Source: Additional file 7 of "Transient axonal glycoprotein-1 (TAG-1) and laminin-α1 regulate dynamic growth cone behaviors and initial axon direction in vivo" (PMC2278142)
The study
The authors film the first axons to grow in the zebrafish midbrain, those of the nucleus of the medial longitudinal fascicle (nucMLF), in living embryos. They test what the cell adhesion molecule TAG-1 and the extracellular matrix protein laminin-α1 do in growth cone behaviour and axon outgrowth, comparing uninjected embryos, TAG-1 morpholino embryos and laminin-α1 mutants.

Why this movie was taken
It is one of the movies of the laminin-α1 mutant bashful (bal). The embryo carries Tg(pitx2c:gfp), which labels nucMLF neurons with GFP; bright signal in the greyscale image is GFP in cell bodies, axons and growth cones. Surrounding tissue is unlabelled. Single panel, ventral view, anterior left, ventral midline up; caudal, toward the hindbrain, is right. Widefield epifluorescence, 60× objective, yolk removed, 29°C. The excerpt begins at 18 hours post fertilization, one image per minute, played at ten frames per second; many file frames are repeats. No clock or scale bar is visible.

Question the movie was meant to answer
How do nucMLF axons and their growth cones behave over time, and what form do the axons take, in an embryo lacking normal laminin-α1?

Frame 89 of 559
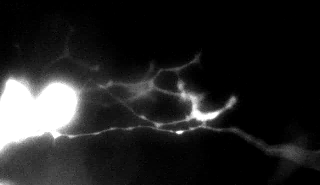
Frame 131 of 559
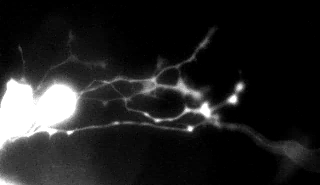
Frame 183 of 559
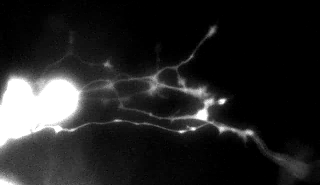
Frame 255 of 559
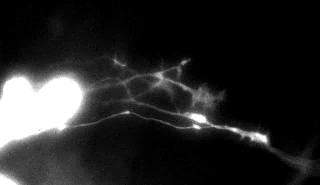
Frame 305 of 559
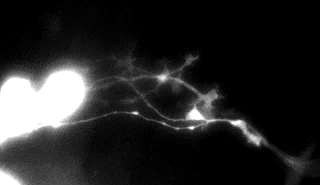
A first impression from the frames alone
The neuron appears to swap leading ends and leave its bright bulk behind. Seen: the midline spike's beads merge and are reeled back while a foot on the cone's lateral side spreads and then advances caudally along the outer axon. The very bright bulk does not follow it but remains upstream. Established: growth cones can turn by branching and by selective retraction of one side. Inference: here steering may occur by replacing the growth cone, with much of the old cone's cytoplasm stranded as a varicosity. Overlap with a follower axon remains possible.

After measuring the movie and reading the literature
A nerve tip switches its leading branch
In one zebrafish embryo lacking normal laminin-α1, what looks like a single growing nerve tip withdrew a branch pointing toward the midline while another advanced along a neighbouring fibre, and a bright swelling stayed behind for over two hours.

What cannot be tested comes first: no single neuron is labelled and nothing was photoconverted, so whether the two ends belong to one neuron, and whether the bright mass feeds the new tip, is inferred.

The visible event is confirmed, once, in one axon. The file holds 186 distinct one-minute images with negligible drift. The bright cone touches the outer axon with thin protrusions at frames 119-125, and a bright leg joins them at 134-140. From there a foot spreads laterally, then runs caudally along the outer axon. Meanwhile the two beads on the midline spike fuse and are drawn in; the spike is gone by about frame 194. Spike area falls from 138 to 0 px between 134 and 197, while foot signal rises from a baseline of 7.5-13 to 32-54 thousand units after 206. Both coexist about 20 minutes: a fork followed by a choice.

Two facts change the story. The cone already had a lobe on the outer axon at frame 1 and left it for the midline, so the foot marks a return. And the bright mass was parked before the foot grew, so the swap did not deposit it. It is saturated; it lasts to the end of the movie, with its saturated area somewhat reduced.

Is it one neuron? For: the bridge precedes the foot, and the authors mark spike and foot with the same open arrows at 0:55 in Fig 6a, symbols that label branches of individual axons. Against: another bright axon crosses the same point, and at frames 149 and 173 the link to the bulk is dimmer than that axon. I put one neuron at about 70%.

Among five other movies opened, one mutant movie (S6) shows a clear branch replacement, in a lone cone without an overlapping axon: a caudal branch takes the lead and the old bulk shrinks from 61 to 9 px in about 7 minutes. That supports replacement, but counts against lasting stranding, which repeats in 0 of 5. An uninjected embryo (S2) shows a similar, ambiguous event, so no claim about laminin-α1 is made. S1, S4 and S5 were sampled coarsely.

The paper states that mutant cones split and make divergent branches, using this movie. It does not describe the replacement order, the return, or the persistent mass. Turning by branch selection is, from memory, established; searches 31-37 found no direct text. I judge it a real event and a new case of a known kind, of modest interest; cause and mechanism are untested.

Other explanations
1. The foot is the growth cone or a side branch of the lower bright axon, which passes through the junction and carries its own bead near (187,127). For: overlap from about 149; link dimmer than the lower axon at 149 and 173. Against: the bridge from the bulk comes first; the authors' labelling. About 25%.
2. Ordinary turning with a varicosity left at a pause point. Largely the same event in other words: two leading structures coexist about 20 min, so branching plus selective retraction fits, a known kind of turning.
3. Focus or gain artefact. Focus and brightness jump near 128-131, 143-149 and 173-179, and single intensity values there are unsafe; but shape and position change progressively. Under 5%.
4. Specific to laminin-α1 loss. Not shown: in S2 (uninjected) a medial beaded spike also rounds off while a fan along the neighbouring axon enlarges, though possibly two cells.
5. The bulk is a pile-up at contact with the dim neighbouring cone. They touch on and off from about 56 to about 330, and the bulk persists afterwards. Open; one case.

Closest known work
PMC2278142 (source; the only paper opened): same movie, same two branches marked on one axon, growth cone splitting stated. What is left: the order in which one branch is lost and the other leads, the return to an earlier course, and the persistent bulk (one case).
PMC3549987 (abstract in search only, not opened): zebrafish motor axons first branch by growth cone bifurcation; about branch formation, not replacement.
PMC3240471 (abstract only, not opened): modelling paper stating that rapid growth of one branch often accompanies retraction of nearby ones; same reciprocal pattern, no live growth cone.
From memory, untested: turning by branch selection in grasshopper pioneers and Aplysia cones, and remnants left on the axon by paused cortical cones. These would cover both halves; searches 31-37 did not return them, so this is a lead and not a check of novelty.

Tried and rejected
Automated blob tracking lost the bulk in some frames (e.g. 116, 146) and took the bead on the lower axon instead; those rows were not used. Spike and foot distance columns were contaminated by other structures; areas and fixed-ROI sums were used. Mass balance between bulk and foot was not attempted because of saturation. The foot ROI contains part of the outer axon (baseline 7.5-13), and the spike ROI contains the dim neighbouring cone, which is why it rises again after about 230. Neck profiles use a fixed line, are focus-sensitive and gave mixed results, so they do not settle identity. Stranding of most cytoplasm and mutant specificity were dropped as claims.

